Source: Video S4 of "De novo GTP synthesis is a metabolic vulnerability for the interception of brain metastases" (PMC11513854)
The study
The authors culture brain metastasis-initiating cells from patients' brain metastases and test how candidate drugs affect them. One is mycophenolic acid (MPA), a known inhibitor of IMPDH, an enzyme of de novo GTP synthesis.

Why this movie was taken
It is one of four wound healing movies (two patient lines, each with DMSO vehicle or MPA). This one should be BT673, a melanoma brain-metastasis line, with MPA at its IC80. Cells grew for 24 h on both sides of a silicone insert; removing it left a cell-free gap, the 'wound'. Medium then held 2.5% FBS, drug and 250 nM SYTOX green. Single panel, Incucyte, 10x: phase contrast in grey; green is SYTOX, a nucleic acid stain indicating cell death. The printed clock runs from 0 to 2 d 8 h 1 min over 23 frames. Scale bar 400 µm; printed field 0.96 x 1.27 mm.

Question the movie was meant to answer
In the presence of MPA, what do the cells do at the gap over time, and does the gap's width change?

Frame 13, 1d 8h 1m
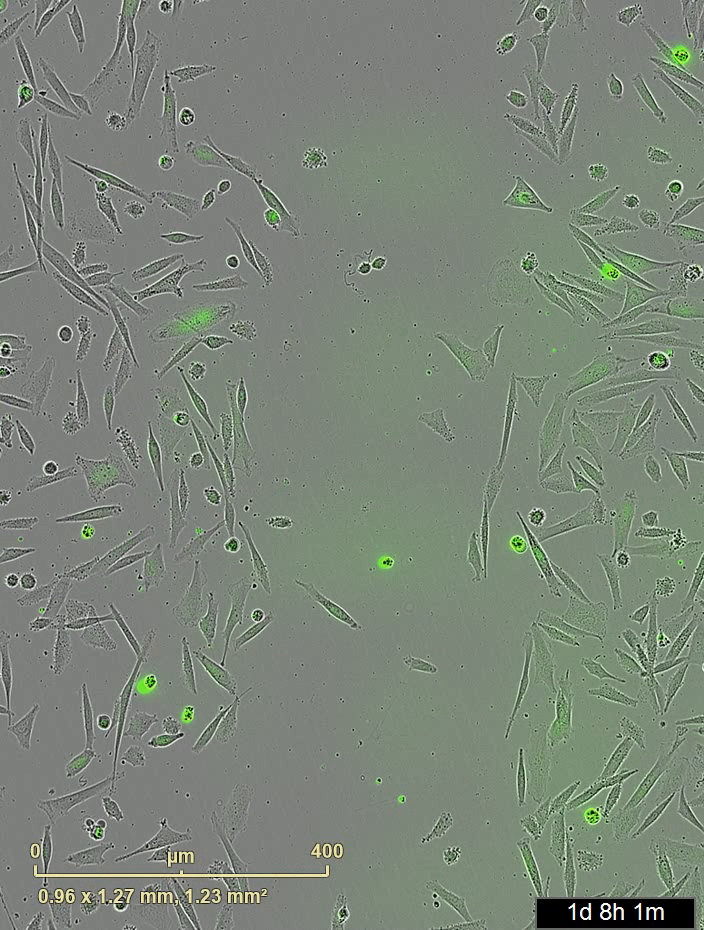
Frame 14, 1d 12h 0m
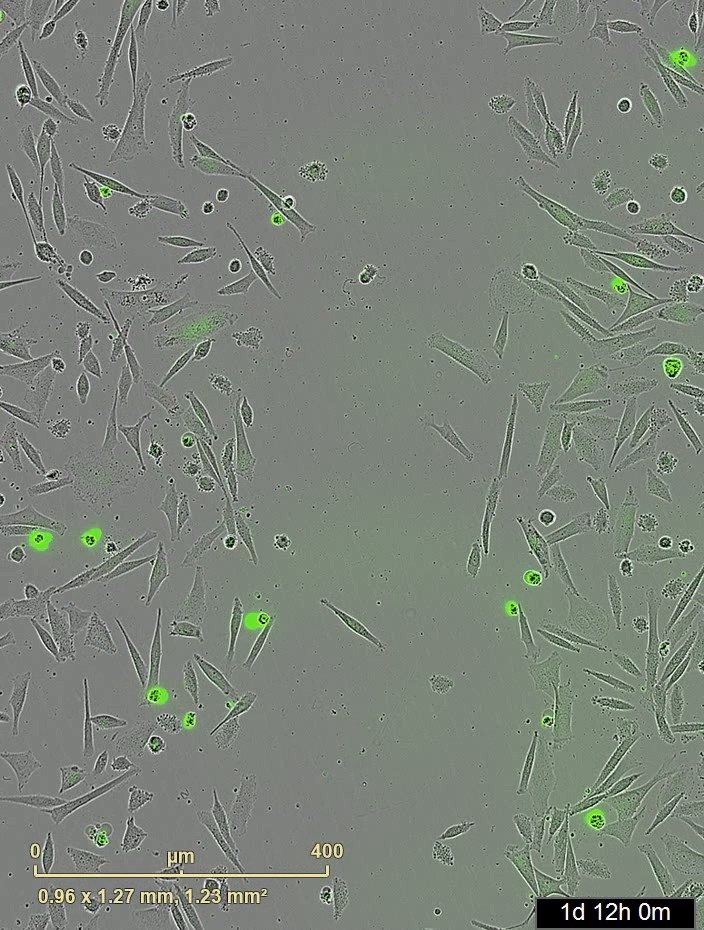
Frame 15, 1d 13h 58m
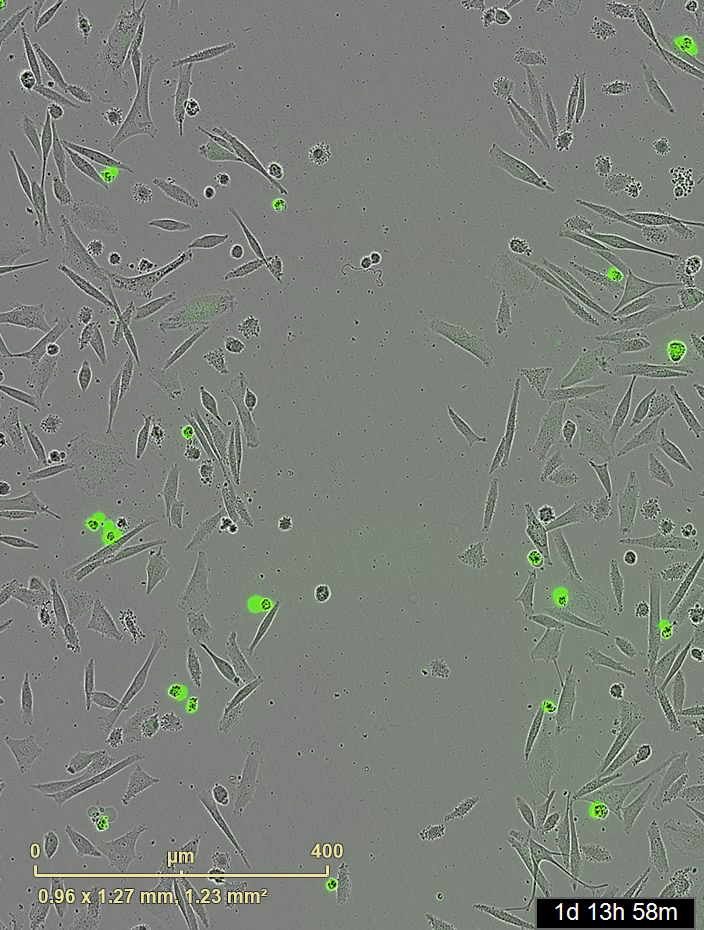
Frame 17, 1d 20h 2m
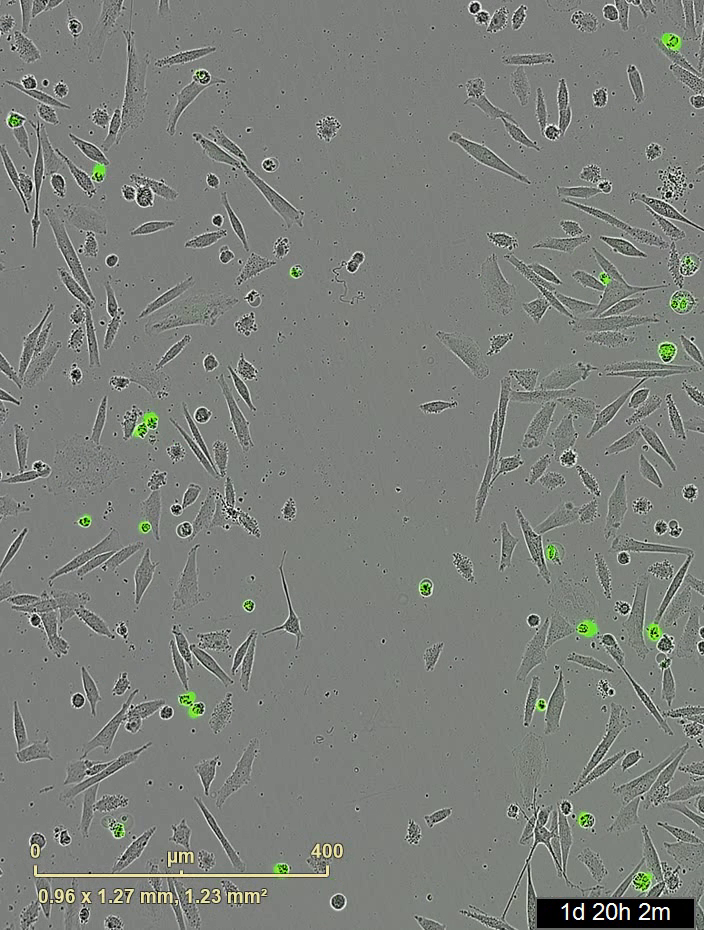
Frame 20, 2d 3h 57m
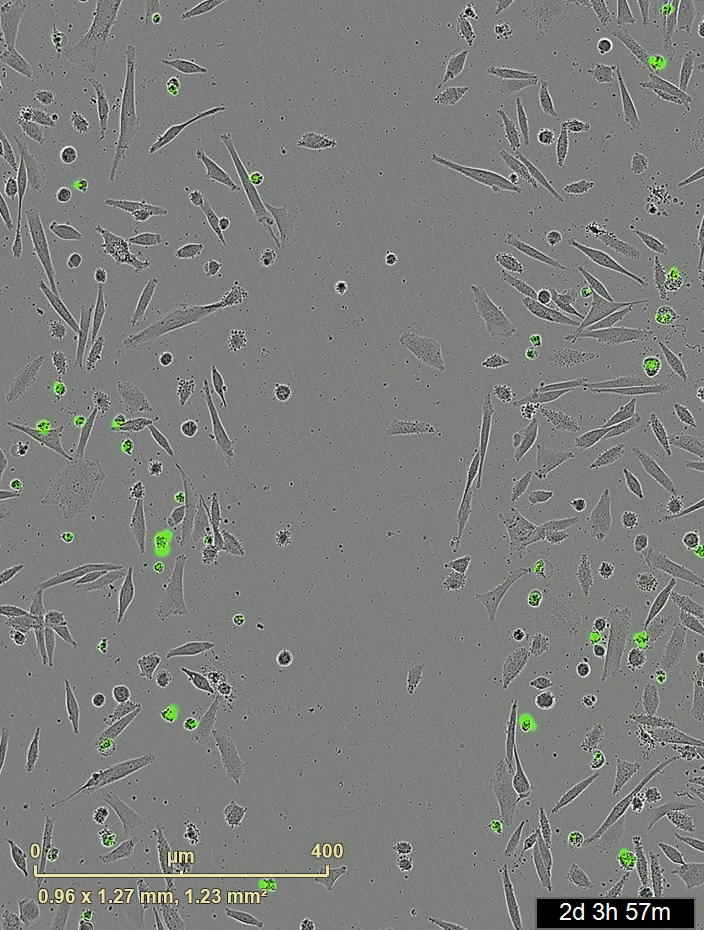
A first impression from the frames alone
A rough, blebbed-looking cell stays round, attached and SYTOX-negative for about a day. Seen: the cell shortens by 1d 8h, is a rough-surfaced sphere by 1d 12h, and stays at almost the same place without clear SYTOX to 2d 8h. Smooth, SYTOX-negative spheres coexist with it. Established: apoptotic blebbing usually leads to membrane failure within hours in culture without phagocytes, and in melanoma Rac favours mesenchymal spreading while Rho/ROCK contractility favours rounded, blebbing amoeboid states. Inference: GTP shortage may tip some cells from spindle to a rounded, contractile, amoeboid-like state by lowering Rac more than Rho. If so, the gap would stay open partly because cells change migration mode, not only because they die.

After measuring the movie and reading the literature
Rough round cells survive, also without the drug
A melanoma cell beside the gap draws in its ends and stays unstained by the death dye as a knobbly ball for about 20 hours; one lone cell in the untreated movie did much the same for 12 hours, so the drug is not required, though such cells were commoner in the single drug-treated well.

What could not be tested comes first: there is one well per arm, no label for Rac, Rho, myosin, caspase or GTP, and no frame interval short enough to see blebs cycle. Cause and mechanism are therefore untested.

The reader's cell is real. It leaves the left population as a motile spindle, shortens at 32 h and is compact and knobbly in 9 of 9 frames from 36 to 56 h. It shows no detectable SYTOX: green excess 0-3 grey levels, against about 29-141 in positive cells. After drift correction it moves 34 um net. Its surface pattern correlates poorly between frames (0.38) while one ghost-like corpse keeps its pattern (0.78). It is unlikely to be an inert corpse, but stalled death is not excluded.

Can such cells recover? Of 9 rough cells picked at frame 15, 2 clearly re-elongate, 1 begins to in the last frame, 3 stay compact and 3 cannot be followed. None of the 6 followed becomes clearly SYTOX-positive. So recovery occurs, but it was seen in a minority and not in the target.

Is the drug needed? No: one isolated cell in the BT673 DMSO movie becomes rough, compact and SYTOX-negative and stays so for 12 h. Both BT478 movies, DMSO included, are full of such cells at time 0.

Is the drug irrelevant? The count speaks against that. In 16 unlabelled tiles from frame 22, 19 of 128 MPA cells (15%) and 8 of 188 DMSO cells (4%) were rough. The gap remains without the richest tile (11 of 107). Yet masking was weak, the DMSO field is more crowded, and tiles are not replicate wells. I therefore call enrichment plausible, not shown.

The proposed Rac-over-Rho amoeboid switch is not supported. GTP shortage is published to lower RHOA as well as RAC1, the target hardly travels, and the state occurs without drug. The nearest opened paper already links IMPDH inhibition, lower Rac1 and slower wound closure in melanoma.

The source paper plots wound coverage only; the text found, Figure 2, mmc1 and mmc6 do not mention this morphology. Left as new is a modest question: does IMPDH inhibition make this partly reversible state commoner, independent of density? Replicate, density-matched wells with guanosine rescue would answer it.

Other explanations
1. Slow or stalled death with a sealed membrane (about 0.2 for the target). For: it never re-spreads; SYTOX-positive cells increase late. Against: 20 h without SYTOX, changing surface, 0 of 6 followed rough cells became clearly positive. No caspase or annexin V label, so not excluded.
2. Amoeboid conversion by Rac falling more than Rho (about 0.05). For: IMPDH inhibition lowers Rac1 activity in melanoma; rough cells are commoner in the MPA well. Against: RHOA activity falls too on IMPDH2 loss; 34 um net in 20 h is not amoeboid migration; the state occurs in DMSO. No GTPase was measured.
3. Drug-driven loss of spreading without a specific Rac/Rho switch (about 0.1 as the main cause; larger as a contributor). For: 15% against 4%, and late rise in compact cells. Against: density differs, one well per arm.
4. Mitotic arrest: unlikely for a rough, reshaping cell; may explain some smooth spheres.
5. Artefact (drift, cell swap, display): unlikely; the cell is isolated in every frame and background debris holds still after registration.

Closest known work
Nearest opened: PMC13622192 (keyword passages): IMPDH inhibition in Rac1 P29S melanoma lowers Rac1 activity, invasion and wound closure. Same: target, tumour type, assay. Differs: passages read show no rounding or long-lived rough cells. PMC8526568 (opened): GTP supply controls RAC1; IMPDH2 loss also lowers active RHOA. PMC2675064 (opened): MPA causes Cdc42- and actin-dependent necrosis in lymphoid cells. PMC6770829 (opened): review citing Kiguchi 1990 on melanoma differentiation by IMPDH inhibitors; original not opened. PMC4651903, PMC8423822, PMC13286362 (search openings only): rounded, blebbing amoeboid melanoma or cancer cells. Left as new: only a possible enrichment of long-lived rough cells under IMPDH inhibition, in one well.

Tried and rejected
Separating rough from smooth by counting dark puncta failed, so a check counts (3-11 per frame in frames 2-12 and 35-37 in frames 20-22 with MPA; 3-14 with DMSO) are compact objects with false hits, not rough cells. My first unmasked eye count (about 30 in 1.23 mm2 with MPA; about 18 in 1.65 mm2 with DMSO) is replaced by the tile count. Automatic tracking lost the row 7, row 15 and DMSO cells over parts of their paths; those rest on film strips. A density-matched comparison restricted to isolated gap cells was looked at but has only a few rough cells in each movie, too few to decide. Raw displacement was rejected because of stage jumps.

